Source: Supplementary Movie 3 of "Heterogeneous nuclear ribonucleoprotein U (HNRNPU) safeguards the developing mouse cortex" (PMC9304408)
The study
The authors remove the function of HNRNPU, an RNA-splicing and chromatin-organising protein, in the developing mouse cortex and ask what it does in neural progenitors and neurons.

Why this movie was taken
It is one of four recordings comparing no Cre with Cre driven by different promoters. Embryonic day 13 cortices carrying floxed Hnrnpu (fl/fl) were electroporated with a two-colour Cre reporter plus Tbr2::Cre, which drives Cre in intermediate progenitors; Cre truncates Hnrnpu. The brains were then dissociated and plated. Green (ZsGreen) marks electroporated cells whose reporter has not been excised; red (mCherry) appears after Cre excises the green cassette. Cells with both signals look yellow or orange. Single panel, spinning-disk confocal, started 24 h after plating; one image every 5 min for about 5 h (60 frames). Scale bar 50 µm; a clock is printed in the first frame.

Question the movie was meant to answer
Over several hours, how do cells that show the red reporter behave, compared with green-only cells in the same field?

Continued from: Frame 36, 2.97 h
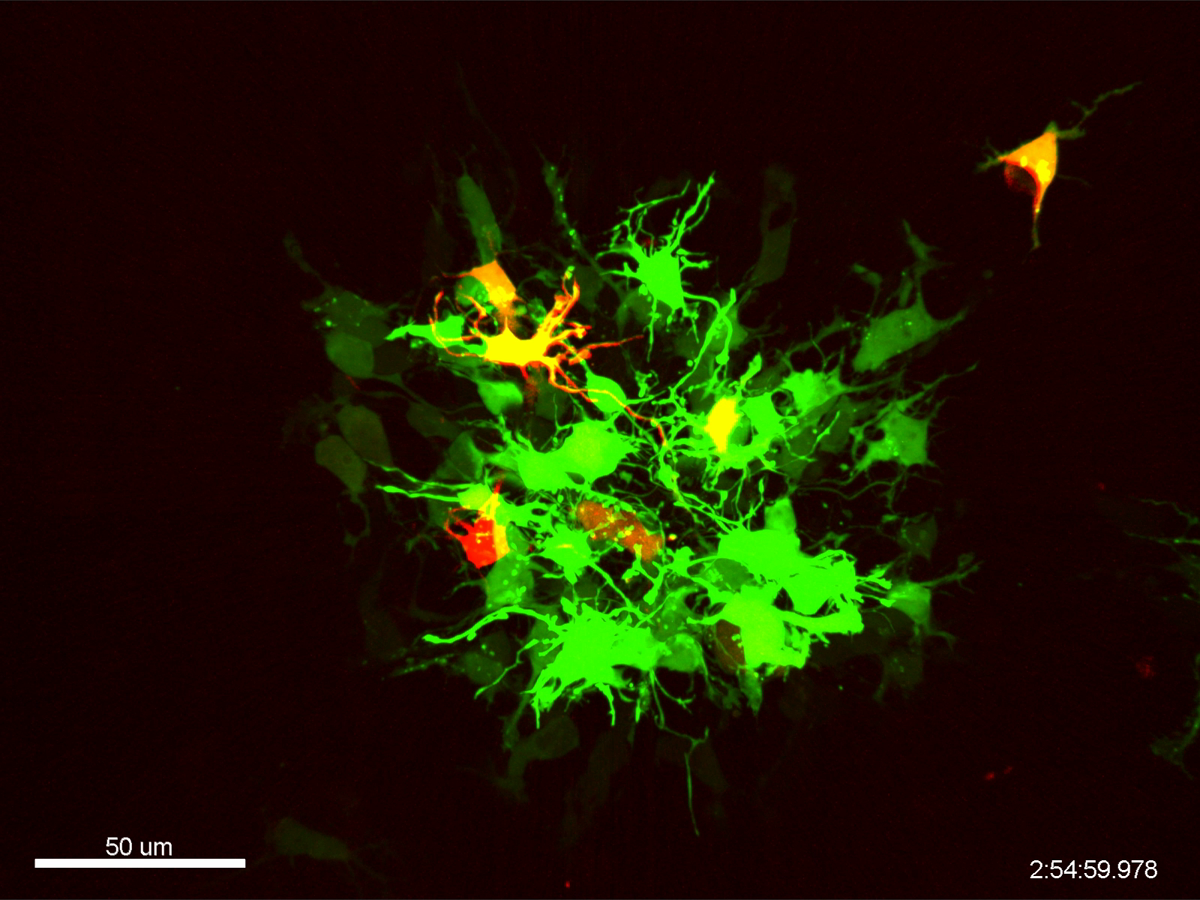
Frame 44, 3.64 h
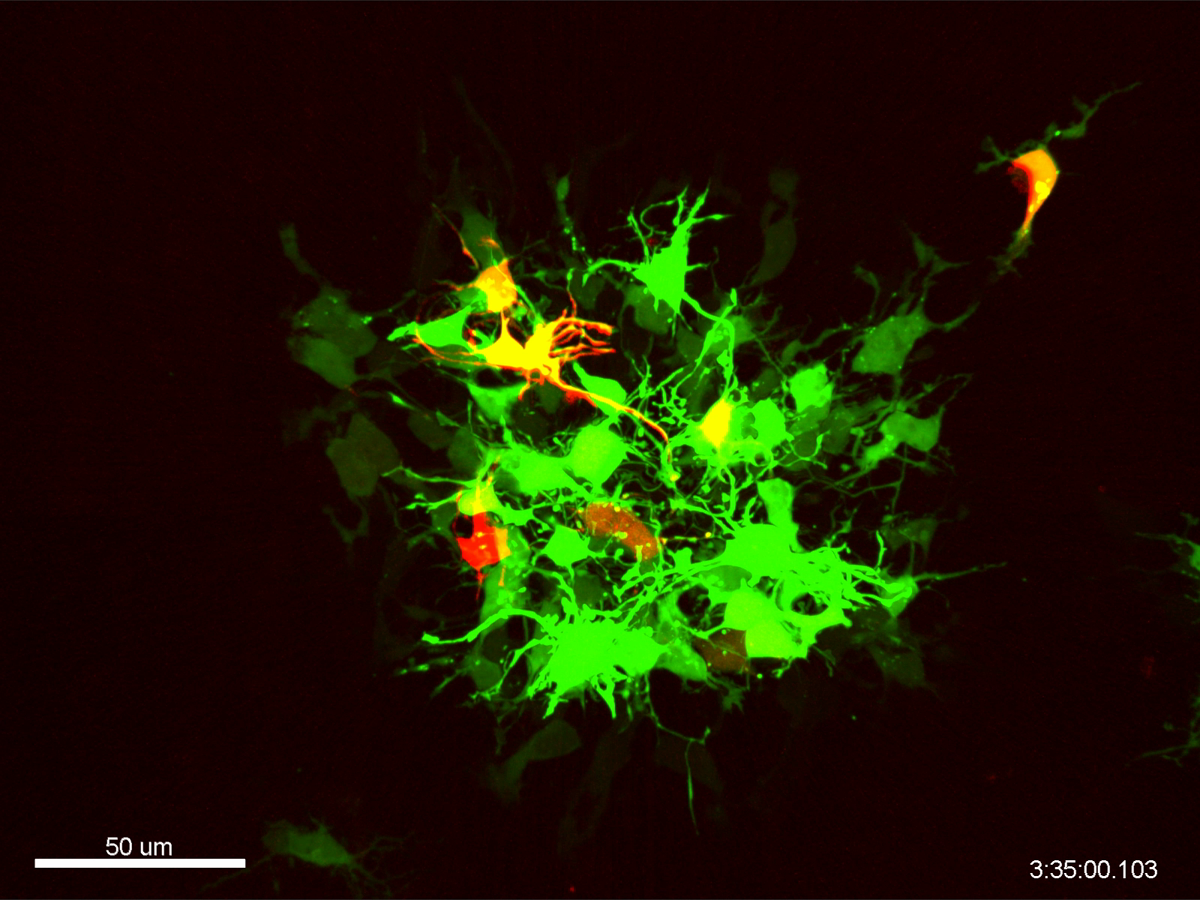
The mCherry-positive cells regain outgrowth, which weakens the reading that their losses are progressive. In the bright double-positive neuron, the faint distal strand of the longest process brightens to a clear tip at 3.1–3.2 h, then fades from 3.4 h while the proximal shaft thickens; by 3.64 h the brightest visible end is a bead about 10 µm short of that tip. Material may be loading into the shaft before the growth cone can hold its position, though waning mCherry detection also hides thin distal segments. The neuron thins its upright neurite to a filament, leaving a fan of short branches.

Its double-positive neighbour narrows its soma and sprouts a thin outward process after 3.3 h. The mCherry-dominant cell spreads a broad process that becomes an outer process of about 20 µm by 3.2 h, reduces it to a thin arch by 3.56 h, then grows one downward. The isolated cell re-extends its lower process toward the cluster by roughly 5–10 µm.

The granular central cell becomes smoother, which argues against blebbing death. ZsGreen-only neurons also reshape their processes, so remodelling still does not separate the groups. A ZsGreen-only cell outside the cluster brightens in place, from new reporter or a focus change.

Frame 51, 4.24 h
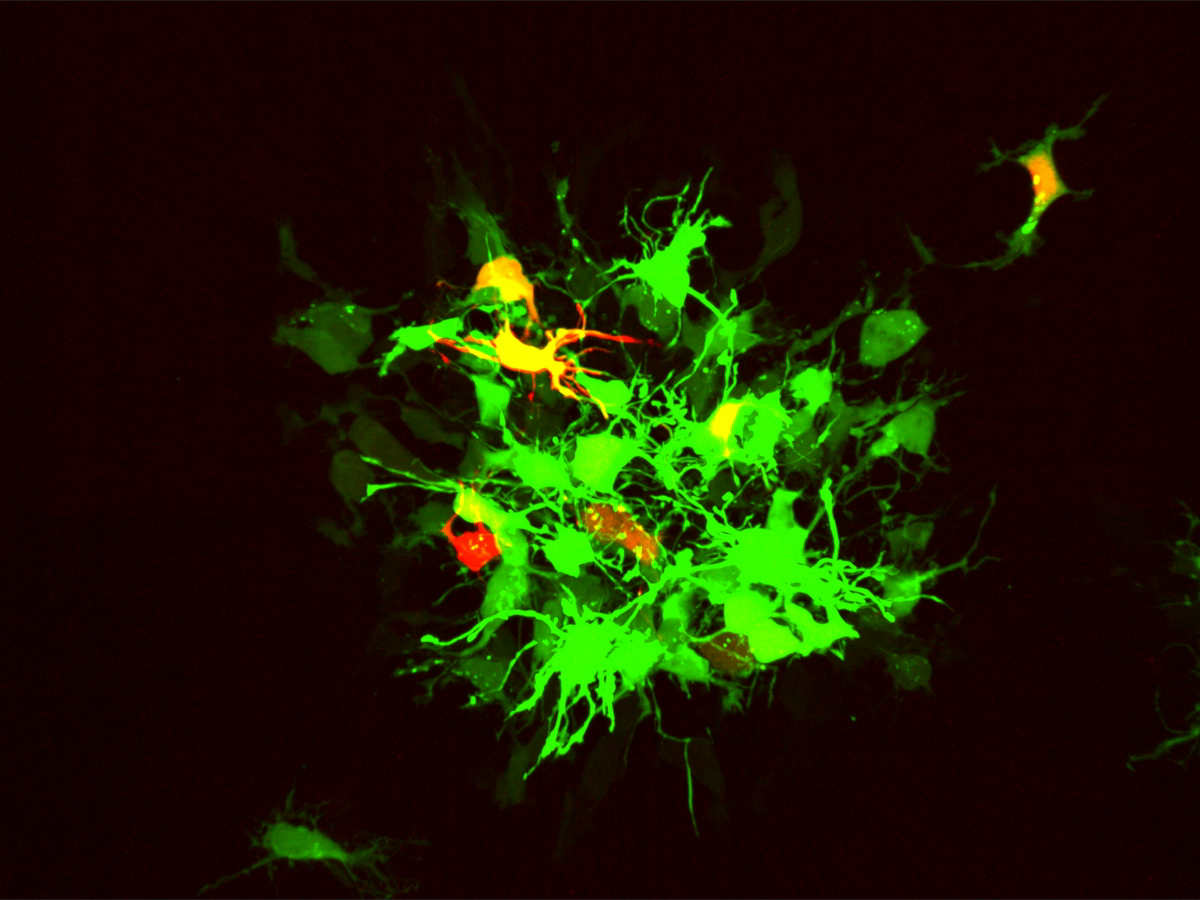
The bright double-positive neuron withdraws most of the visible process I took for a presumptive axon while a competing neurite makes a brief advance. Its longest process thins by 3.9 h, then loses about 20 µm of visible length, mostly by 4.07 h. Its branch fan resolves into a dominant side neurite that advances about 15 µm by 4.07 h, then gives part of it back, so the neuron is probably still choosing an axon and shifting cytoskeletal material between neurites. Reporter loss from a thinning tip could exaggerate the retraction, since mCherry is beginning to drop in other cells too, but the soma remains intact.

Its double-positive neighbour withdraws outward processes, broadens its soma and sends a process toward it. The isolated cell's lower process meets one from a ZsGreen-only neighbour by about 3.73 h, the first link between it and the cluster, while its soma narrows and its flanking lobe disappears from both reporters. The mCherry-dominant cell again withdraws its downward process.

The central cell regains puncta, so its earlier smoothing was not lasting evidence against stress. ZsGreen-only neurons push out several long processes, and one ZsGreen-only cell withdraws its processes and rounds up, possibly before mitosis.

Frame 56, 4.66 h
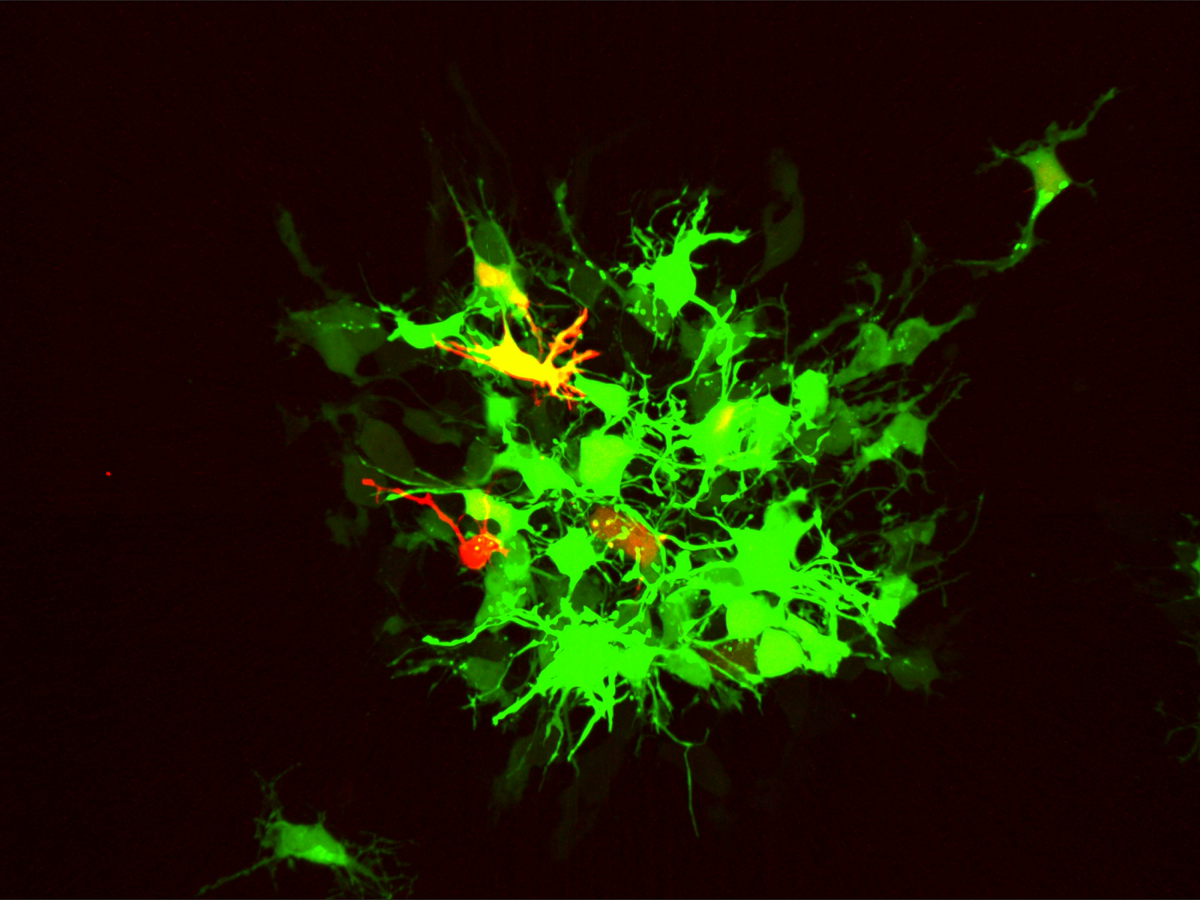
A ZsGreen-only cell near the cluster's outer edge divides, which shows that the culture still contains a cycling progenitor. It rounds fully by 4.32 h, with a darker band that is probably the aligned chromosomes, is cleaved into two lobes at 4.41 h, and leaves two daughters that spread and extend processes by 4.66 h. No mCherry-positive cell divides in this interval.

The mCherry-dominant cell makes its longest excursion so far, which further weakens progressive degeneration as the explanation for its repeated withdrawals. It pushes out a broad process by 4.32 h, then lengthens and slims it into a roughly 30 µm shaft with a branched tip while its soma becomes compact. That needs coordinated actin and microtubule assembly, and perhaps moves cytoplasm from soma to process.

The bright double-positive neuron's side neurite loses about 13 µm, largely by 4.41 h, while a neurite beside it thickens and lengthens. Its double-positive neighbour narrows its soma. The isolated cell and another double-positive cell lose mCherry without losing shape. Excision is irreversible and immobile fragments have faded too, so focus drift or bleaching is likelier than loss of Cre-active identity. ZsGreen-only neurons also extend and withdraw long processes, so turnover remains shared.

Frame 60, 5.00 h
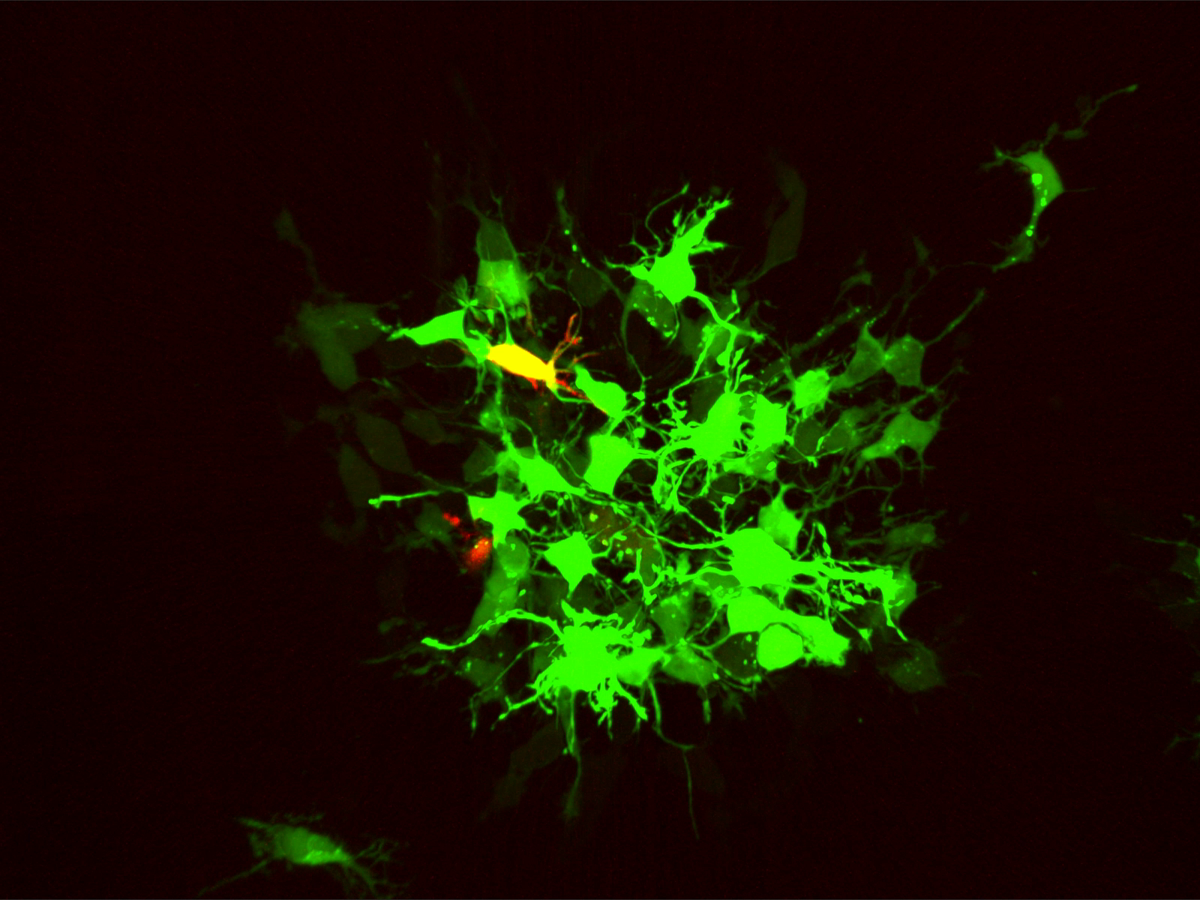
The mCherry-dominant cell withdraws its long excursion, but its final appearance cannot be read as death. Its process still spans about 25 µm at 4.75 h, about 16 µm at 4.83 h and about 11 µm, thicker, at 4.92 h, a steady shortening like its earlier cycles. At 5.00 h its mCherry appears as a smaller, blurred soma and outer beads, yet a faint strand still bridges most of the gap between them and the ZsGreen puncta remain together in the soma. mCherry is failing everywhere: it faded first in immobile fragments, then in the isolated cell, then in other double-positive cells, and this cell is among the last. ZsGreen also dims slightly, so focus drift or bleaching is the likelier cause.

The bright double-positive neuron retracts or thins most neurites in both reporters and smooths its soma into a spindle, while one neurite advances along a ZsGreen-only neighbour by 4.92 h, probably using it as a substrate. The isolated cell keeps its processes and its thin link toward the cluster; its puncta stand out partly because mCherry no longer masks them.

The two ZsGreen-only daughters keep spreading, and other ZsGreen-only neurons lose processes, so five hours show shared, rapid remodelling without a clear Cre-specific death.

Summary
Tbr2-expressing intermediate progenitors give rise to cortical neurons, and HNRNPU supports this lineage through splicing and chromatin organisation. mCherry marks cells with Cre activity, which should have truncated Hnrnpu, though residual protein could delay any effect. About seven mCherry-positive cells, most still carrying ZsGreen, sat in or near a cluster of ZsGreen-only cells, and both groups remodelled processes within minutes. The bright double-positive neuron shifted its soma about 6 µm along its longest process by 1.4 h, moved growth between neurites, then lost most visible length of that process by about 4.1 h, probably before fixing an axon. The isolated double-positive cell moved about 15 µm toward the cluster overall and touched a ZsGreen-only process from about 3.7 h. The mCherry-dominant cell withdrew and regrew repeatedly, reaching about 27 µm near 2 h and 30 µm near 4.7 h before shortening again. One ZsGreen-only cell rounded and divided at about 4.4 h; no mCherry-positive cell visibly divided. Label times run up to about 5 min ahead of the printed clock.

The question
Partly. Through 4.24 h, mCherry-positive cells persisted and remodelled much like ZsGreen-only neighbours, with no clear death (compare 0.00, 1.44, 2.54 and 4.24 h). Afterwards mCherry fell in one cell after another, but fragments that never moved had been fading since the start and cell shapes stayed recognisable in ZsGreen, so focus drift or bleaching explains the loss better than a change in the cells. The apparent pieces of the mCherry-dominant cell at 5.00 h are mostly still bridged by faint signal. In the companion recording with CAG-driven Cre, bright double-positive cells round into smooth spheres and leave fragments; nothing comparable happens here. Fragments in the mCherry channel at 0.00 h do not prove earlier deaths, because the recording without Cre has some too. A single division does not establish a difference between the groups. Few cells, one cluster, no later frames and no HNRNPU measurement mean this movie neither shows nor excludes selective loss.

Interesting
First, the bright double-positive neuron gave up most of its longest visible process while other neurites grew and shrank. It may not yet have fixed polarity, or HNRNPU loss may destabilise axons; moderate confidence in the behaviour, because mCherry was dimming, and low in the cause. Live axon-initial-segment or microtubule markers in matched Cre-active wild-type and floxed neurons would test this.

Second, the mCherry-dominant cell recovered from several collapses. It may cycle through actomyosin-driven exploration, or stress may eventually exhaust recovery; high confidence in the cycling, very low in death. Longer, focus-locked imaging with caspase and membrane-integrity reporters, with and without myosin inhibition, would separate these.

Third, a ZsGreen-only cell divided and both daughters spread within about half an hour. It may be a progenitor that never activated Tbr2::Cre, or one that received no Cre plasmid; high confidence in the division, low in its identity. Tracking mitoses in both groups over a full day, with Tbr2 staining afterwards, would show whether Cre-active progenitors still divide.

